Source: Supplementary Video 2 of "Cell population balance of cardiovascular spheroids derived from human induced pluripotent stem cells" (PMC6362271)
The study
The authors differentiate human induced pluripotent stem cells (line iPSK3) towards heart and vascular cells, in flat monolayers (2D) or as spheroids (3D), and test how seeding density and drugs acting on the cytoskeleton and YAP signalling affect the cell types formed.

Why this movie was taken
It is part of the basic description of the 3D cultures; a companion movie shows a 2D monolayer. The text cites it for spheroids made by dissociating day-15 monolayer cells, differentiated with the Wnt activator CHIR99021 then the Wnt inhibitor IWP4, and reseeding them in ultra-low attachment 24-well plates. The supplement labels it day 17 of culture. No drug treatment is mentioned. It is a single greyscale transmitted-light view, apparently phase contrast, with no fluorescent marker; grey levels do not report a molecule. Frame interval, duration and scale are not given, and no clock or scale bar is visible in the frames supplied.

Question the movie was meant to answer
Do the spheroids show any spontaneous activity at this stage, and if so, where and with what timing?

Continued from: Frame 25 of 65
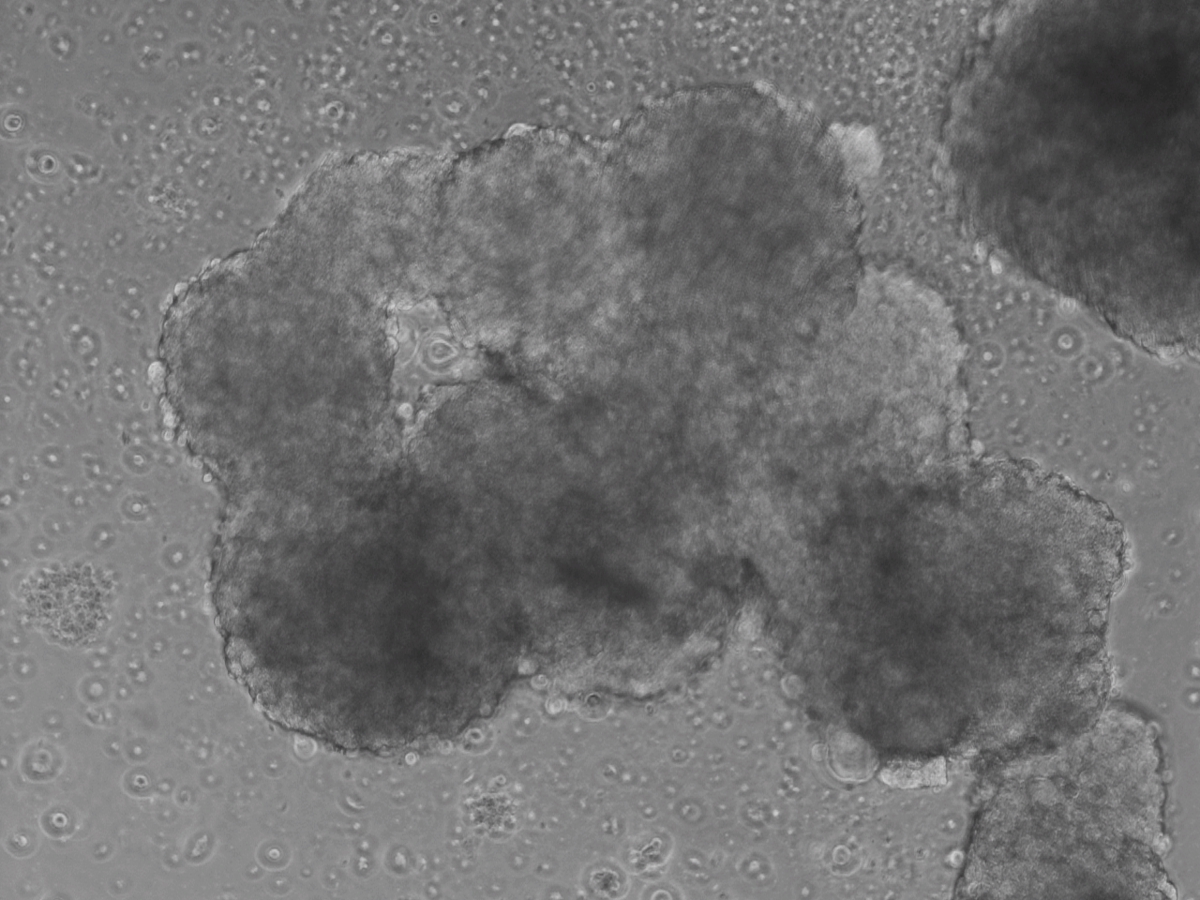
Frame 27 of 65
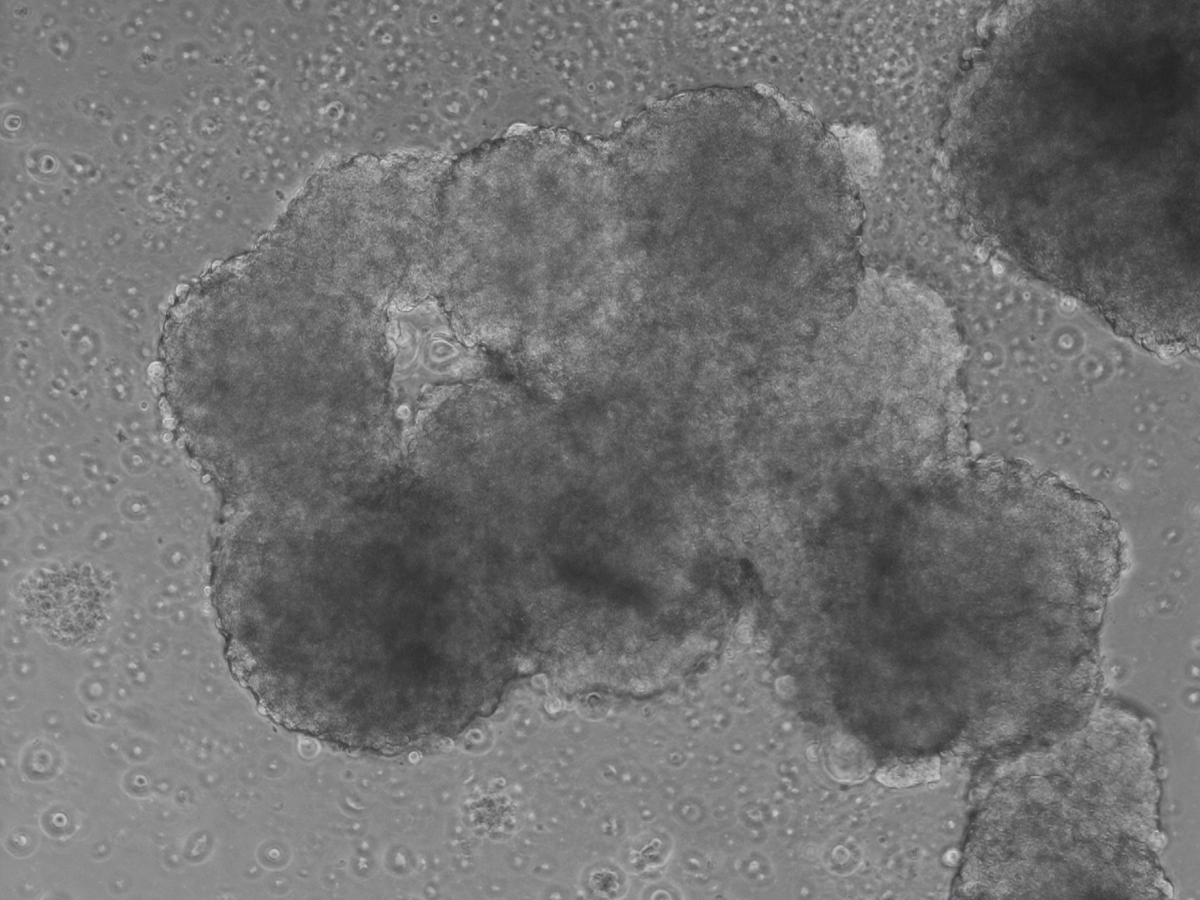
The third twitch in the main cluster is now relaxing, completing the same out-and-back cycle as the first two. The lower right lobe draws back toward the cluster in both steps, carrying its pale marginal cells and the abutting lobe. Its texture streaks in frame 26 and is only partly sharp by frame 27, whereas the upper lobe's crown has already settled. The upper lobe therefore finishes first again. A repeatable order could mean staggered activation, or simply that the outlying lobe, loaded by its neighbour, recoils more slowly.

The separate neighbour has completed a brief twitch of its own. Its border, retracted and smeared in frame 25, is crisp and nearer the cluster by frame 27. That fits calcium removal and elastic recoil after shortening, and debris between the two tissues barely moves, which weakens the fluid-push alternative. Its three twitches so far, starting at frames 8, 16 and 24, make a steady rhythm of about eight frames.

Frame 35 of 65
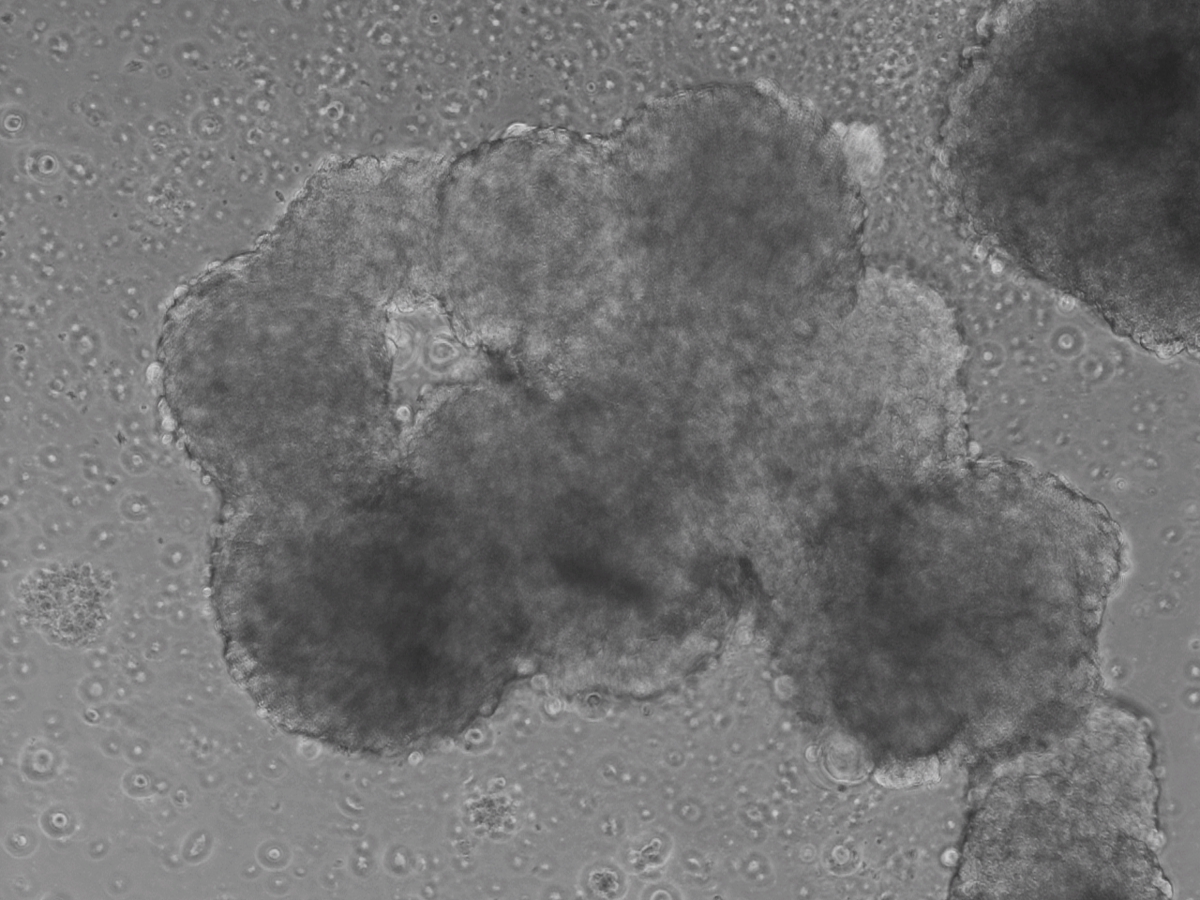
The main cluster rests through frame 34, then starts a fourth twitch. In frame 35 the upper lobe's crown edges outward, while the lower right lobe, its pale marginal cells and the abutting lobe lose their fine texture; debris stays crisp. Onsets near frames 2, 13, 24 and 35 give three intervals of about 11 frames, so the rhythm is regular at this sampling. Spontaneous cardiomyocyte pacemaking probably sets it, with each pause spent clearing calcium and drifting back to threshold. The lower left lobe blurs in the same step, including small cells on its lower rim. Motion is therefore widespread from the outset, as expected if excitation crosses the fused tissue quickly, although passive pulling would look similar.

During the cluster's rest, both other tissues twitch. The separate neighbour's border shifts in frame 32 and recoils in frames 33 and 34, eight frames after its last onset and now three frames ahead of the cluster, as a faster, independent pacemaker predicts. The abutting lobe makes its third solo swing, again farthest twelve frames after the previous one, in frame 32. The cluster's own rhythm shows no visible response to either.

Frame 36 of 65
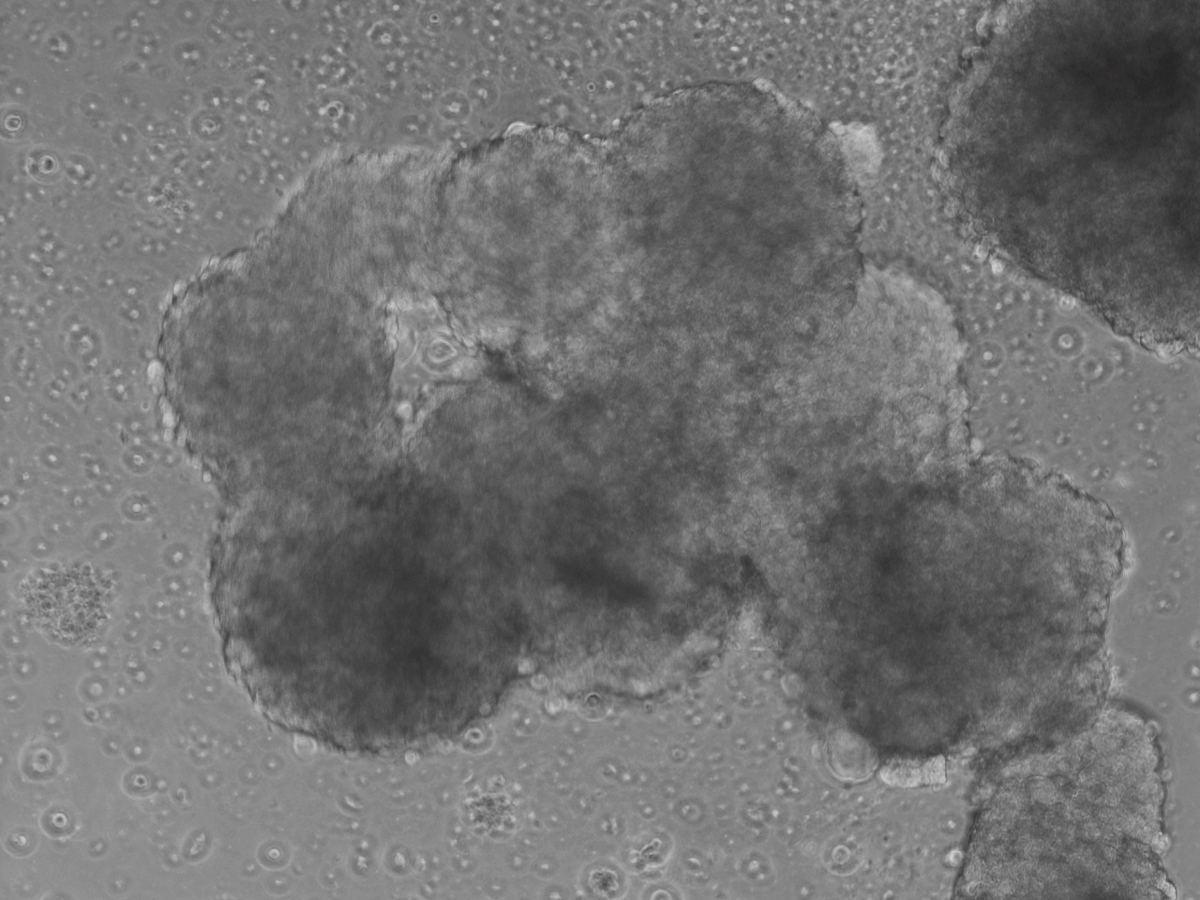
The fourth twitch in the main cluster has probably reached its slow phase, near peak shortening, in the lower right lobe. Its pale marginal cells and the abutting lobe have moved farther outward together. The lower left lobe's rim cells shift the opposite way by a similar amount, so the linked lobes are being spread apart and deformed rather than carried as one body; debris stays put.

The shoulder joining the left and upper lobes is still moving quickly: its border cells are streaked across the tissue edge. This tissue is therefore out of step with the crown and the lower right lobe, either because excitation or shortening arrives later there, or because it is more compliant and is dragged by its neighbours.

The separate neighbour stays at rest, having twitched about three frames before the cluster did. The cluster's beat therefore neither triggers it nor visibly pushes it.

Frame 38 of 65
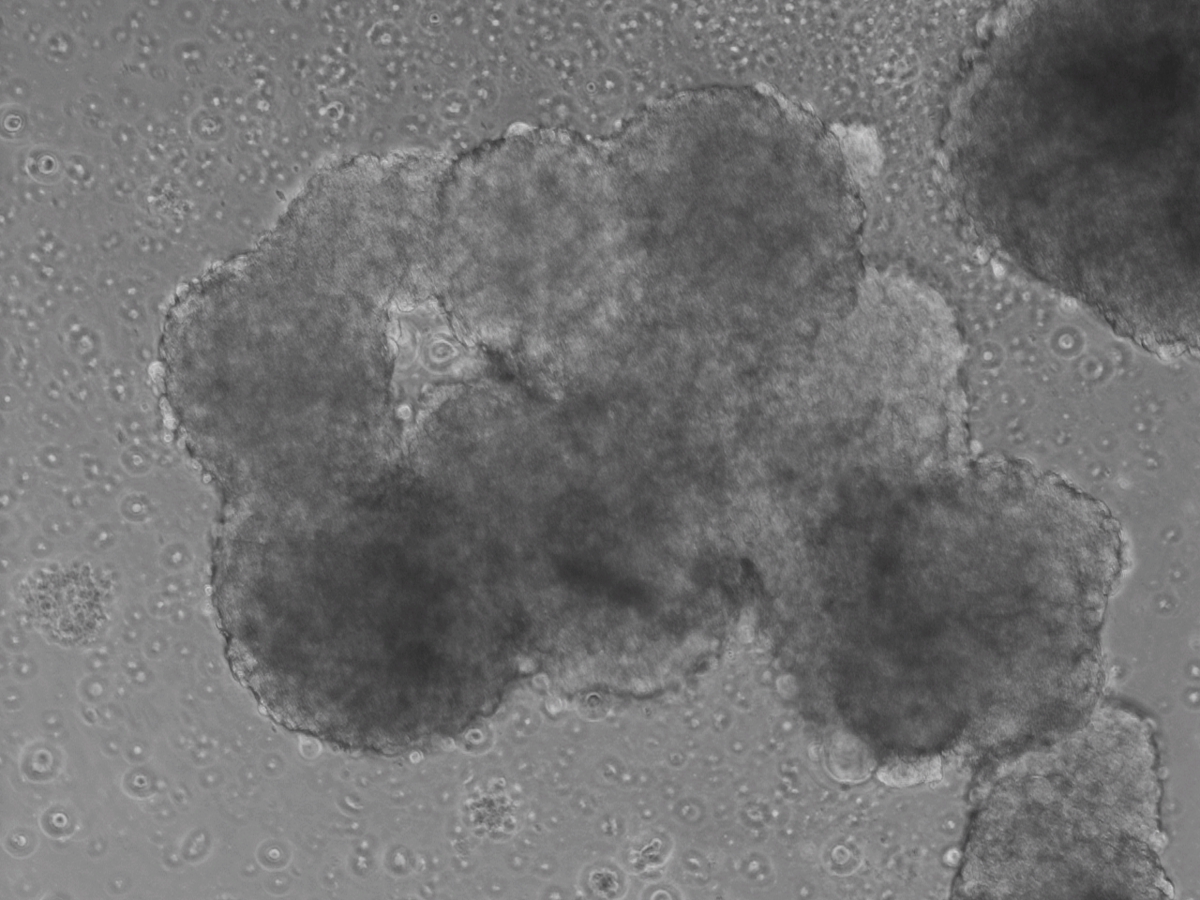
The main cluster's fourth twitch is relaxing, completing another out-and-back cycle. The lower right lobe draws back toward the cluster, most clearly by frame 38, with the pale cells at its lower margin travelling along. Small cells on the lower left lobe's rim edge the other way, undoing their earlier displacement. Opposing lobes converging like this fits tissue recovering its resting shape as calcium is removed and cross-bridges detach.

The shoulder between the left and upper lobes reaches its farthest point in frame 37 and is nearly back at its resting position by frame 38, as is the upper crown, while the lower right lobe still has some of its return to make. The lower right lobe again finishes last, so the order is repeatable, though late activation and slower recoil remain indistinguishable.

The separate neighbour's border shifts slightly toward the cluster without the smear and recoil of its earlier twitches, so it is probably still between beats.

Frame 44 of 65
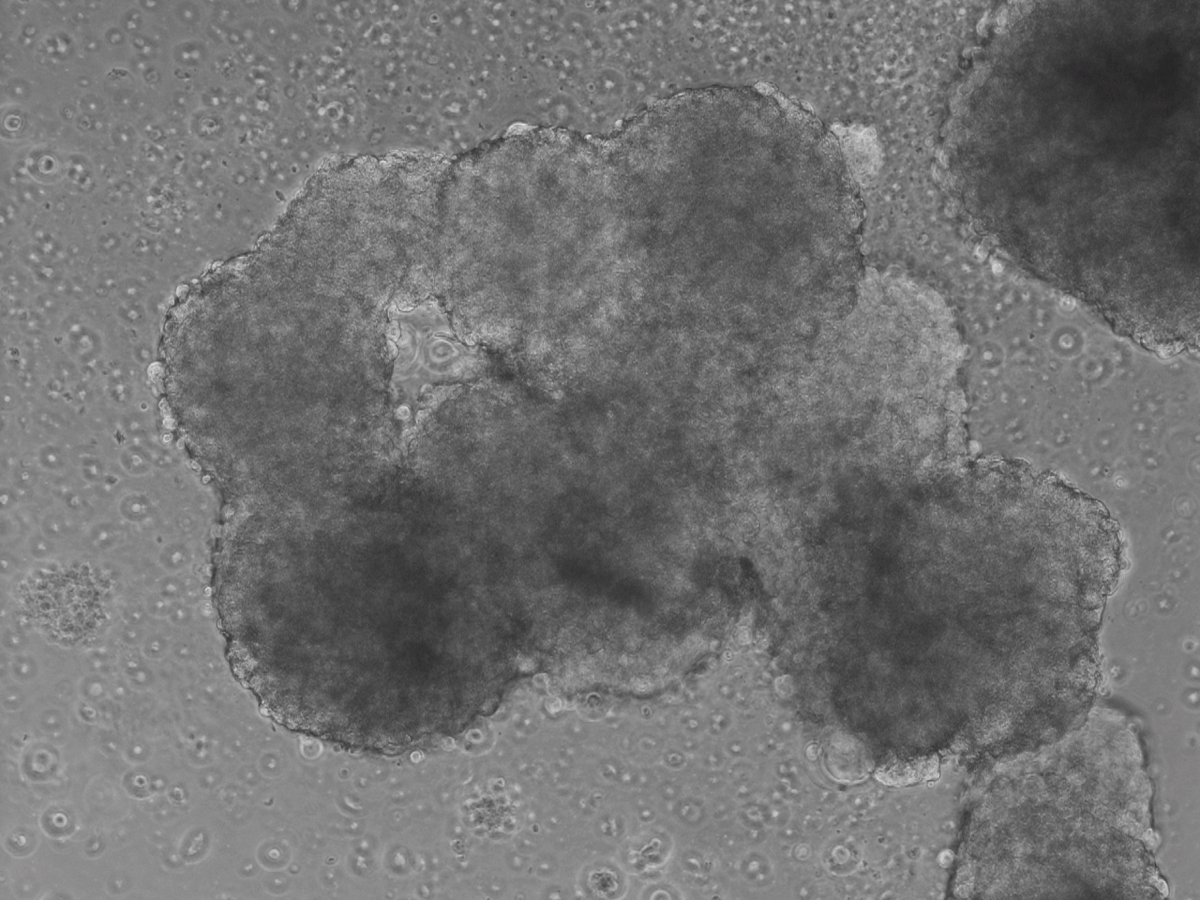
The main cluster rests between its fourth twitch and the next, with the lower right lobe, its pale marginal cells and the upper crown holding position through frame 44. No fifth twitch has started, as expected with onsets every 11 frames or so.

The lobe abutting the lower right lobe does not rest. In frames 43 and 44 it swings sideways by about 4% of its width, its fourth solo move and again twelve frames after the last. That is as large as its outward ride in the shared beat, while its larger partner stays still just across their border, so passive swinging is unlikely. Its own cardiomyocytes are probably firing on a slower schedule than the cluster's, although tissue beyond the view could be pulling it.

The separate neighbour also twitches during this pause: its border shifts in frame 41, snaps back in frame 42 and is sharp by frame 44. Five onsets, at frames 8, 16, 24, 32 and 41, now give it a steady interval of eight to nine frames, independent of the cluster.

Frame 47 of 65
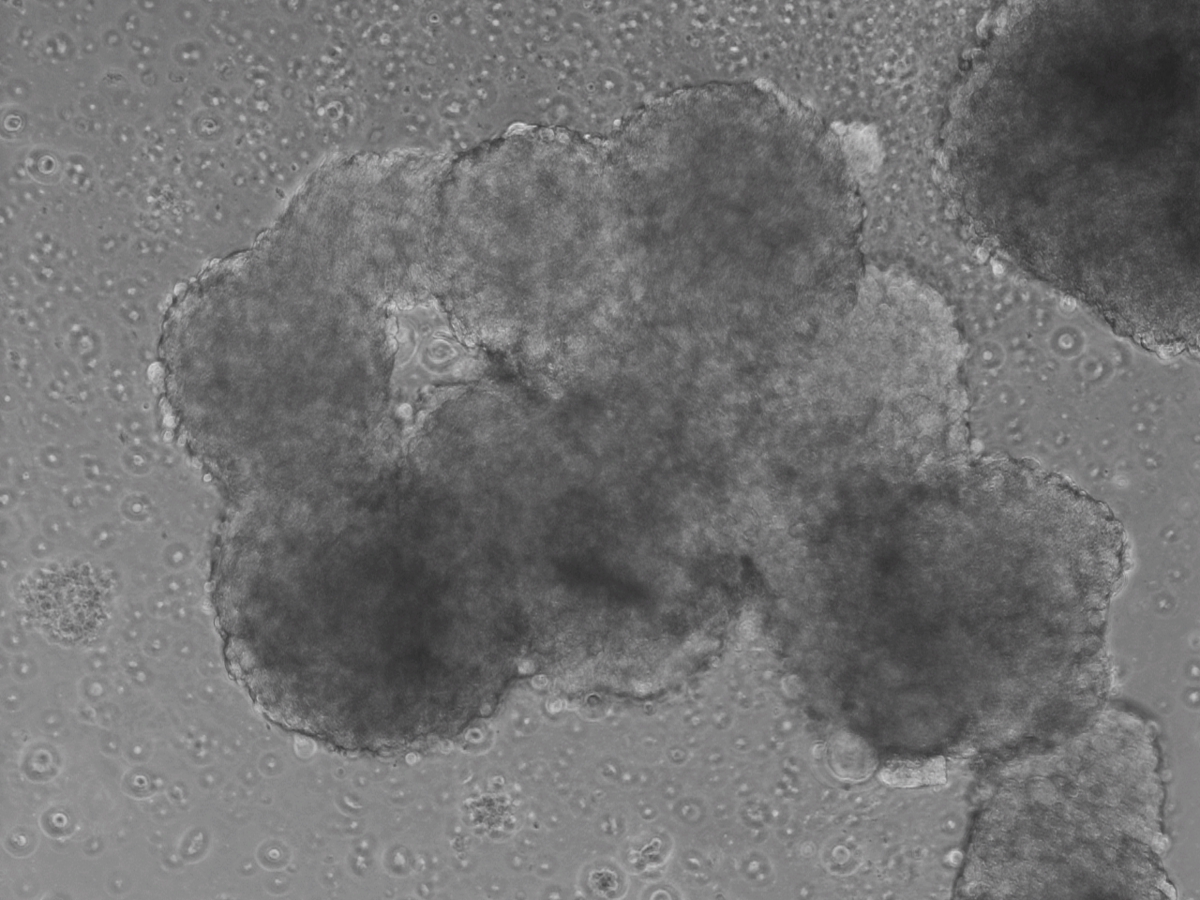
The main cluster begins its fifth twitch on schedule. It is still resting in frame 45; in frame 46 the upper crown edges outward and texture smears across both lower lobes, while debris stays crisp. Onsets near frames 2, 13, 24, 35 and 46 now give four intervals of about 11 frames. Such steady timing fits spontaneous cardiomyocyte pacemaking better than irregular twitching, though no pacemaker site is visible.

By frame 47 the lower right lobe's pale marginal cells and its abutting lobe have moved outward, while the lower left lobe's rim cells shift the opposite way. The shoulder joining the left and upper lobes is again streaked. This repeated deformation suggests that contractile tissue and its attachments are arranged stably, not that shortening begins at random places.

The abutting lobe is still swinging back from its solo move in frame 45 and reaches rest only as the cluster starts. The shared beat then carries it the other way, so passive pushing by its larger partner is enough to explain that part of its motion. The separate neighbour is quiet, between its own twitches.

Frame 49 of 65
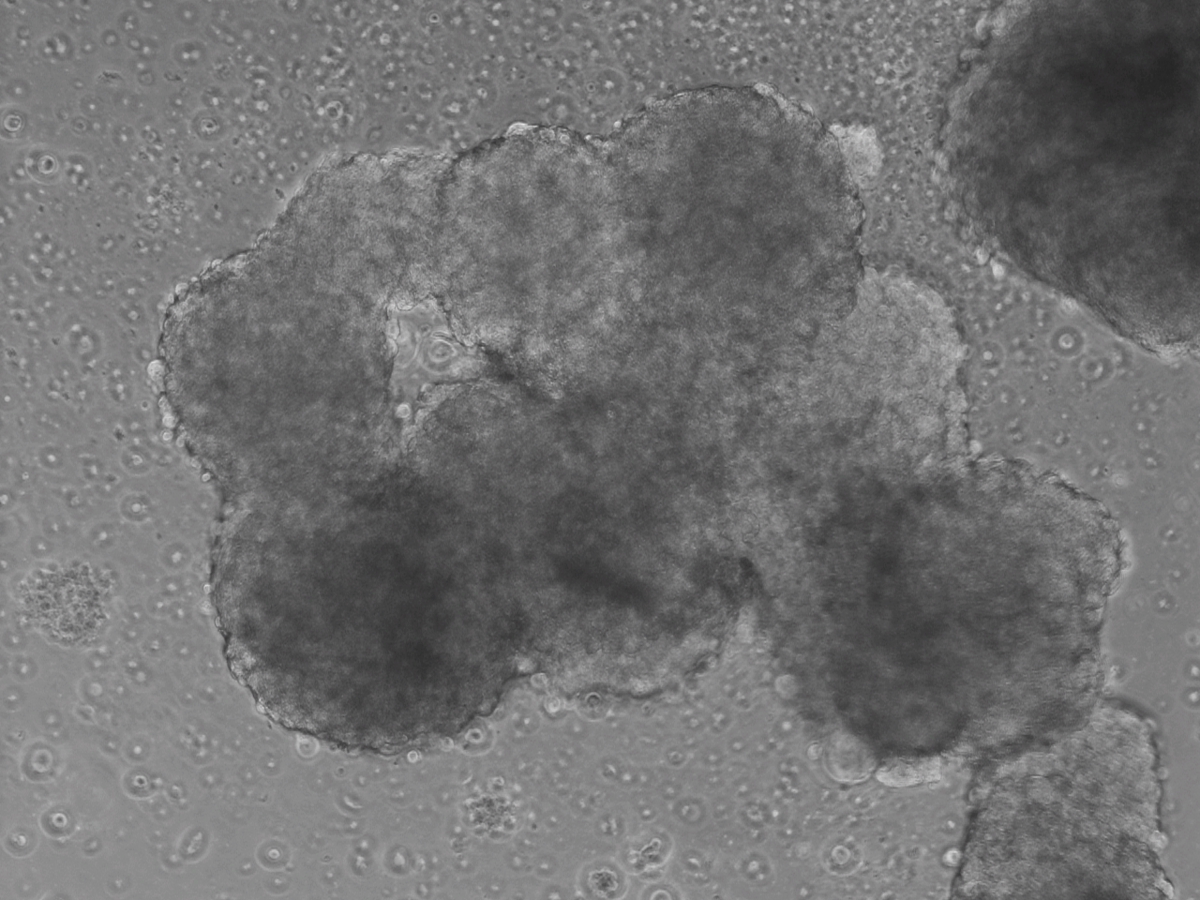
The fifth twitch in the main cluster is relaxing, in much the same order as before. The upper crown sinks first, by frame 48, and then holds. The shoulder is at its farthest in frame 48 and comes back in frame 49. The lower right lobe stays near its outward limit through frame 48. Its return becomes clear only in frame 49, when its marginal cells draw toward the cluster and its texture and that of the abutting lobe streak. Later calcium removal or slower recoil under the attached load could explain the lag.

The separate neighbour starts another twitch: its cluster-facing border, crisp in frame 47, is smeared in frame 49 while nearby debris stays sharp. This is eight frames after its last onset and three after the cluster's. Relative to the cluster, the neighbour was three frames late at frame 16, level at frame 24, three frames early at frame 32, and is three frames late again now. That steady slippage is what two unconnected pacemakers of different rate would produce: the neighbour beats about four times for every three beats of the cluster.

